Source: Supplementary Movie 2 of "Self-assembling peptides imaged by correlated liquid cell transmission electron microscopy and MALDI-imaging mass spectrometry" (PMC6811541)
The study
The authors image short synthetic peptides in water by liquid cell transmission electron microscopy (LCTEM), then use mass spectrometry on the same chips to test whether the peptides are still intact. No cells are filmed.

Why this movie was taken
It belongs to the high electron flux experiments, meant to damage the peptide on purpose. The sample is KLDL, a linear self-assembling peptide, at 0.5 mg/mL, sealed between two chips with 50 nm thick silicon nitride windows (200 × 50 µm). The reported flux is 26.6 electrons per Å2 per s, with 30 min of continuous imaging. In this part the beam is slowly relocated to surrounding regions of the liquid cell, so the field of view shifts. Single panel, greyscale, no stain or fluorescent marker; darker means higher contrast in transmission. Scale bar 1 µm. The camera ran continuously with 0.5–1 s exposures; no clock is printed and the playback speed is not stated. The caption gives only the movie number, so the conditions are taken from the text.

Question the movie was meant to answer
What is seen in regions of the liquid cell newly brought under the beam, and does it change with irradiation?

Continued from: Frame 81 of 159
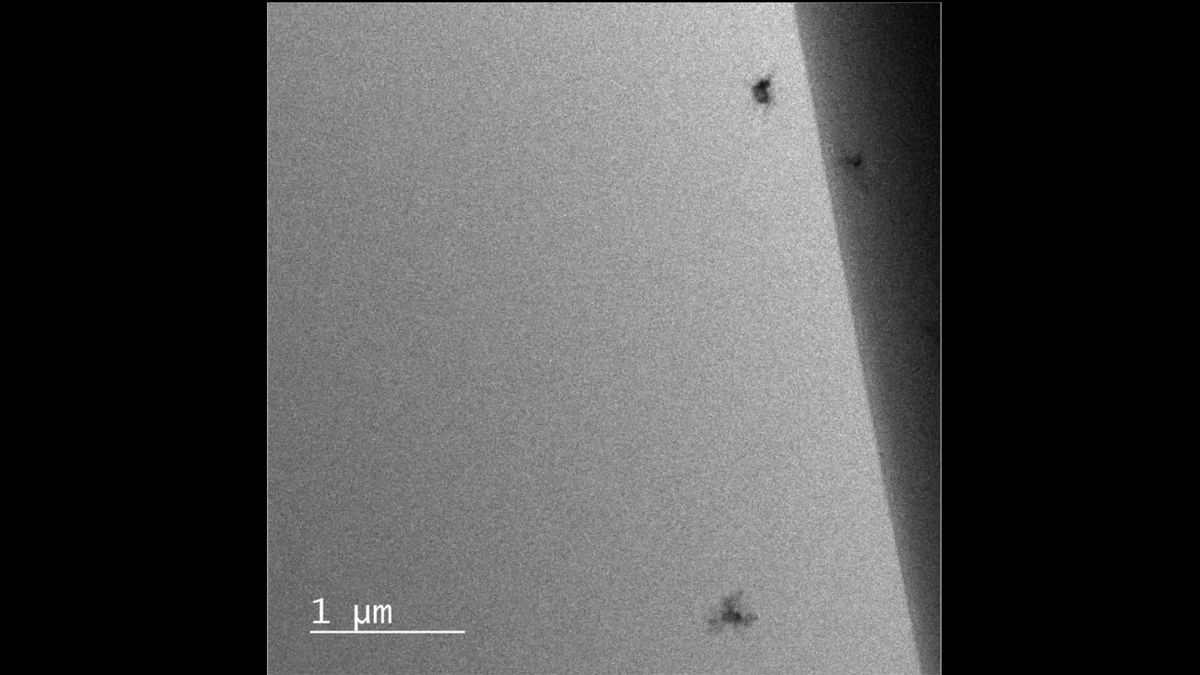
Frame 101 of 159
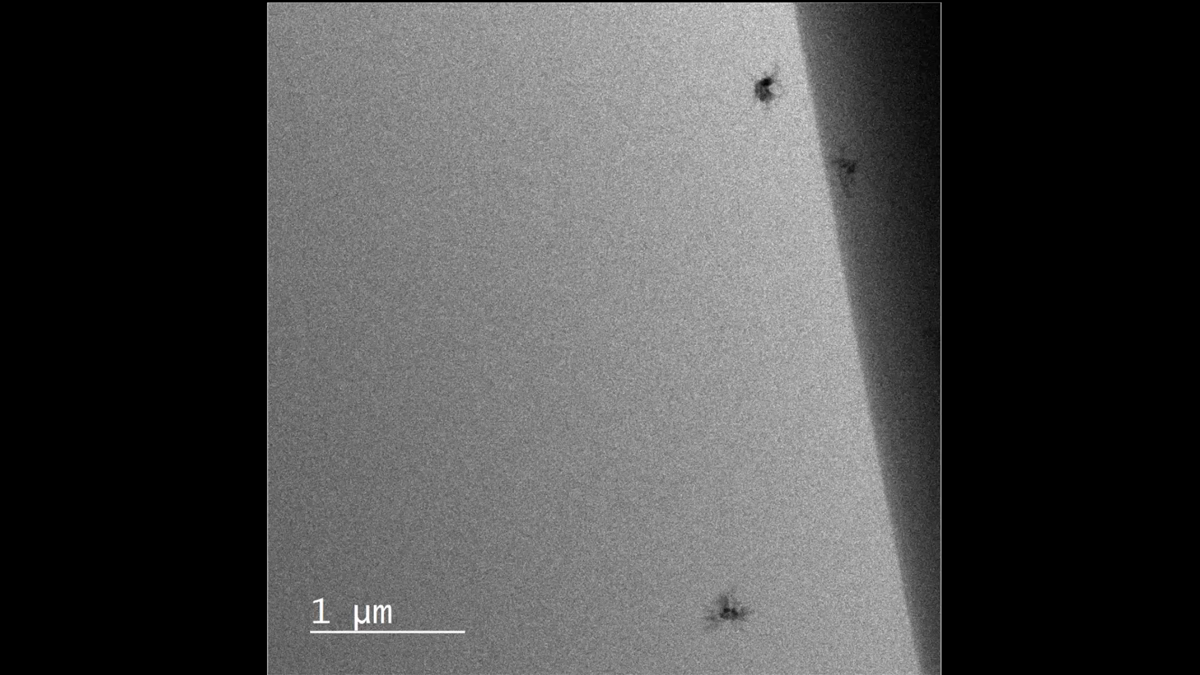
The KLDL-like aggregates keep rearranging their outer fibrils under continued exposure while staying attached, and the nearly motionless window edge means these changes cannot come from relocation. The lobed aggregate reaches toward the window edge with fine projections that look hooked in frames 94–98 and by frame 101 curve into a loop roughly 100 nm across, around a core that stays compact. Such tight curvature points to thin, flexible fibrils, perhaps joined at their tips or overlapping in projection.

The aggregate over the chip frame holds its place until about frame 94, then its core moves roughly 55 nm toward the window by frames 98–101 as its trailing arm changes pose. It is probably pivoting on a flexible tether or switching between nearby contacts, so adhesion allows some local give.

The three-armed aggregate stays open, but its arms look more like fine radiating spikes and its core shows distinct dense points. Both aggregates in the liquid sharpen together from about frame 86, so better focus probably explains the clearer core. Its arms also carry about a tenth less contrast by frames 90–101; slight loss of fringe material is possible, but the change is small. No aggregate clearly grows or sheds a visible piece.

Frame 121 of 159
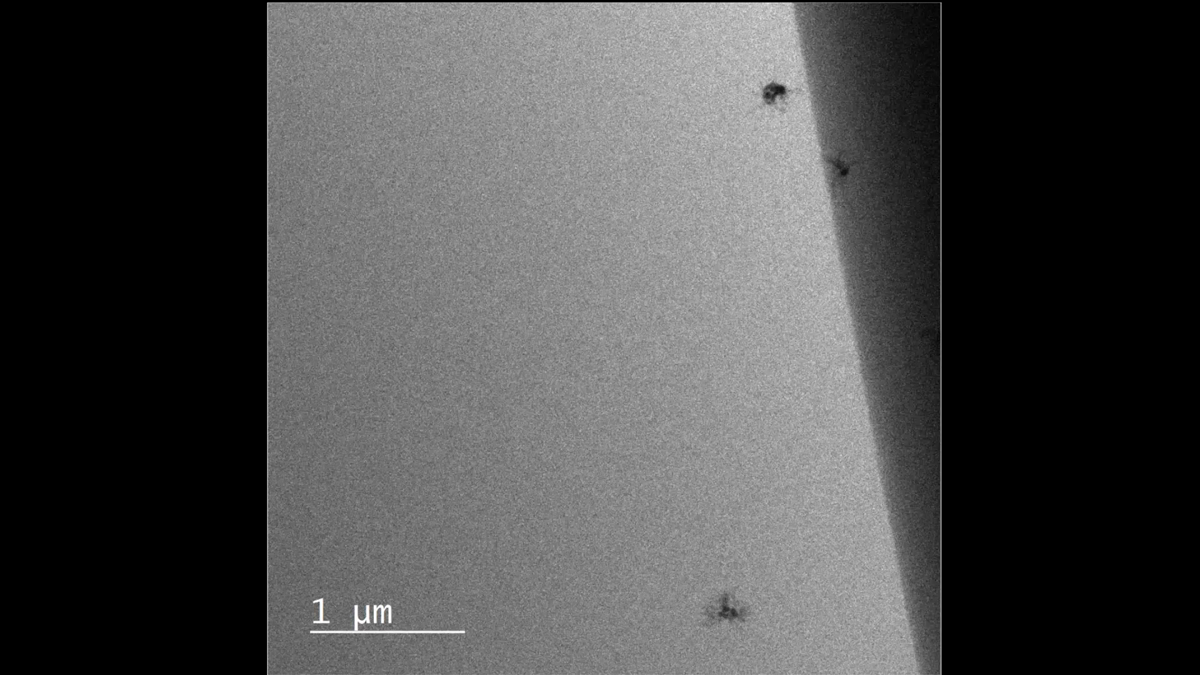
The lobed KLDL-like aggregate is rolling or pivoting on its attachment, so adhesion holds it close to the chip without fixing its pose. It stays upright, with its fibril loop still visible, through frame 110. Between frames 110 and 111 its core steps about 45 nm toward the window edge and turns, the loop opens into separate hairs, and by frame 121 its densest lobe, formerly at one end, faces the edge. Its whole displacement is roughly 50–70 nm. So abrupt a step suits loosening of one fibril contact and settling on others, perhaps through thermal jostling, though beam charging or radiation-weakened contacts could contribute.

The aggregate over the chip frame creeps about 40 nm farther toward the window, while its trailing arm fades and its core looks more compact, probably from tilting or folding; loss of that arm is possible. The three-armed aggregate stays put, but its arms grow sparser and carry roughly another tenth less contrast, and its core looks slightly paler. The neighbouring lobed aggregate stays sharp, which makes defocus a weak explanation. Slow loss of material from the loose fringe, perhaps by radical attack, is the likelier reading, although no fragment is seen leaving.

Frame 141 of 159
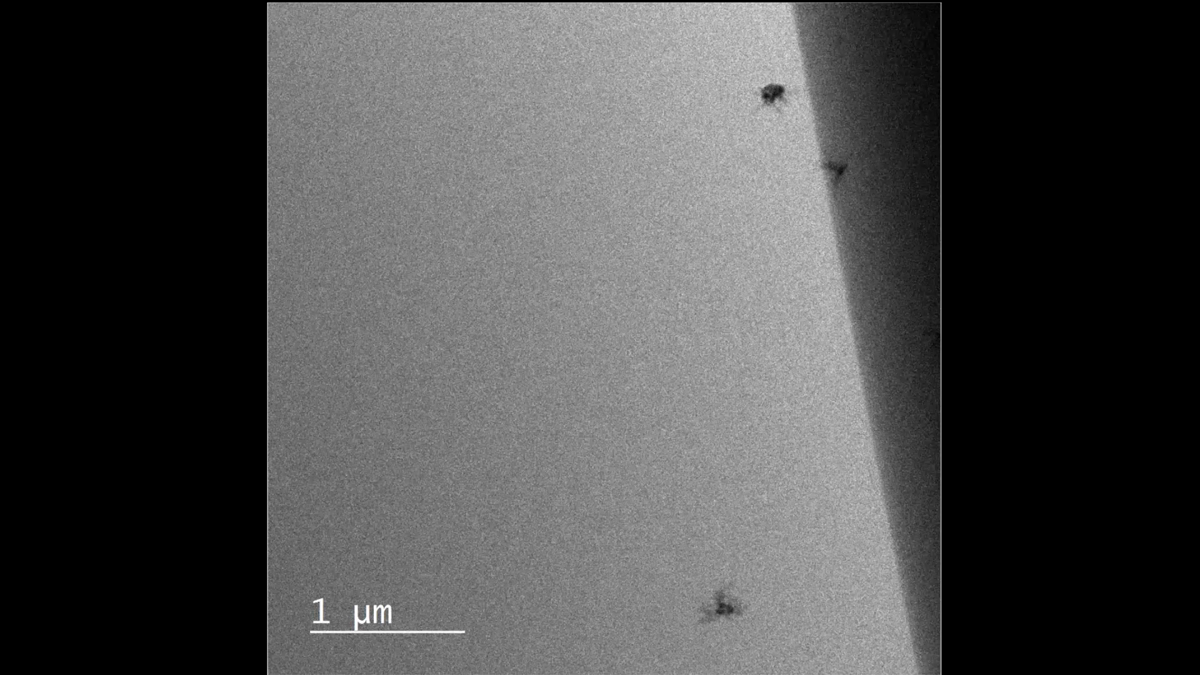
The lobed KLDL-like aggregate has settled into wobbling around fixed contacts. It keeps the pose it rolled into, its densest lobe still facing the window edge, so it has probably found a new stable set of contacts. Its trailing hairs lengthen in frame 131 and splay differently by frame 141.

The aggregate over the chip frame now moves to and fro by a few tens of nanometres with little onward trend, but it gives back none of the roughly 0.1 µm it has moved toward the window since frame 94. Local rocking on top of a lasting change of contacts fits this better than rocking alone. Its arm toward the window shows clearly in frames 124 and 128, several arms spread in frame 131, and by frame 141 it is wedge-shaped. Arms reappearing favour tilting or folding over the arm loss I allowed earlier.

The three-armed aggregate keeps a well-defined core, with its upright and lateral arms still present, but those arms go on thinning: their contrast is about a third lower than around frames 78–89 while the core now holds steady. Tilting would redistribute contrast rather than remove it, so slow loss from the fringe remains the better explanation. Chemical damage inside the cores cannot be judged from the images.

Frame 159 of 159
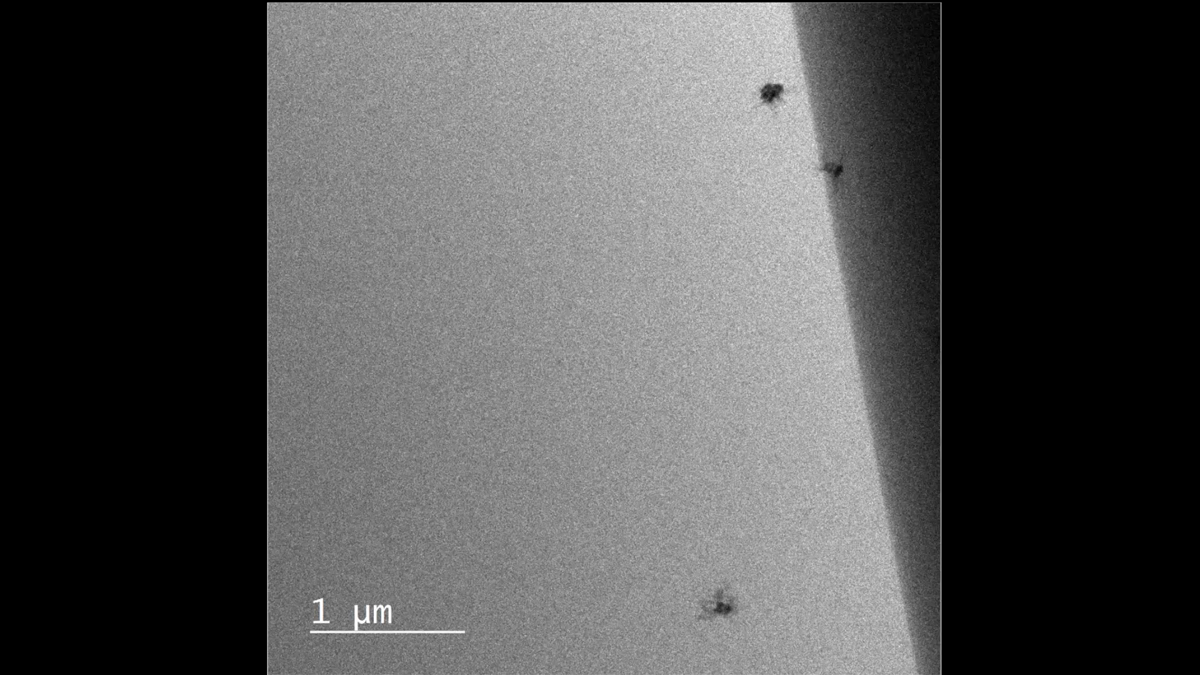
The KLDL-like aggregates end the movie still tethered, with compact cores and changing fringes. The lobed one keeps its core and rolled pose while its trailing hairs lengthen by frames 147–150, then shorten and splay differently by frame 159. The aggregate over the chip frame briefly spreads several arms in frame 144, and its core then rocks about 15 nm nearer the window on average, leaving it about 0.13 µm from where it was first seen. The three-armed cluster keeps its core, but its arms are now thin and its arm toward the window edge has stayed short. Since about frames 78–89 its arms have lost nearly half their contrast and the whole cluster about a quarter.

Across the movie, regions newly brought under the beam held sparse, already formed aggregates. Further exposure produced no growth, nucleation or visible shedding of pieces, but it did accompany slow thinning of the most open aggregate. In liquid-cell work on polymer vesicles, radicals cut chains in some conditions and crosslink them in others (PMC11681318); here, loose arms could be eroded while dense cores persist, perhaps even stabilised by crosslinking. The persistence of cores therefore cannot show that the peptides are intact. That question needs the mass spectrometry.

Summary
KLDL peptides can assemble through leucine packing, charge pairing and β-sheet hydrogen bonds, while the beam makes radicals from water that can cut, oxidise or crosslink them. Only larger assemblies are visible here, and their peptide identity is inferred. No clock is shown, so times are frame numbers; frames 48–52 and 53–58 are each essentially one repeated image.

In frames 1–61, sparse aggregates with dense cores and flexible fringes stayed attached while a thin sliver bent about its tether. Relocation, mainly in frames 65–76, brought in a compact two-lobed aggregate, another over the chip frame and a loose three-armed one, all already formed; the beam then stepped back over ground already seen (frame 77). Through frames 78–159 these stayed tethered while their fibrils flexed. The lobed one stepped and rolled between frames 110 and 111, the chip-frame one moved about 0.13 µm toward the window, mostly after frame 94, and the arms of the three-armed one slowly thinned.

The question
The movie answers this partly. Regions newly brought under the beam hold sparse, ragged aggregates, already assembled on arrival (frames 65–69 and 73), much like those in the first region (frames 1–61). Further exposure changes their pose and fringe (frames 101, 111 and 159) but causes no growth, nucleation or visible shedding of pieces. The one sustained structural change is in the three-armed aggregate: between frames 78–89 and 150–159 its arms lose nearly half their contrast and the whole cluster about a quarter, while its core falls by only about a tenth.

The movie cannot show whether these aggregates predate irradiation. There is no unexposed control, radicals may have reached them first, and the first region is already in view at the end of Supplementary Movie 1. Nor can it show whether the peptides are intact, since broken or crosslinked chains could keep the same outline. Mass spectrometry must settle that.

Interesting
First, compact cores persist while fine fringes change pose, and in the open aggregate thin out (frames 81, 101 and 159). Fibrils may be bundled tightly at a centre and free at their ends, where radicals can reach them. I am confident of the contrast loss, which is absent from the neighbouring liquid, and moderately confident that it means lost material. Repeating the exposure at several fluxes and with a radical scavenger would test it.

Second, attached aggregates roll or creep by roughly 0.05–0.13 µm: the lobed one steps about 45 nm between frames 110 and 111, and the chip-frame one nears the window from frame 94 to 159. Several weak, exchangeable membrane contacts could allow this. I am confident of the movement but not its cause. Varying flux, salt and membrane charge would help separate thermal motion, charging and adhesion.

Third, thin assemblies bend tightly: the sliver goes from nearly straight to strongly curved (frames 1 and 61), and fibrils on the lobed aggregate curl into a loop about 100 nm across (frames 98–110), though β-sheet fibrils are often stiff. They may be loose or beam-weakened bundles, or curved ones seen from changing angles. My confidence is low; tilted imaging and low-flux controls would distinguish these.

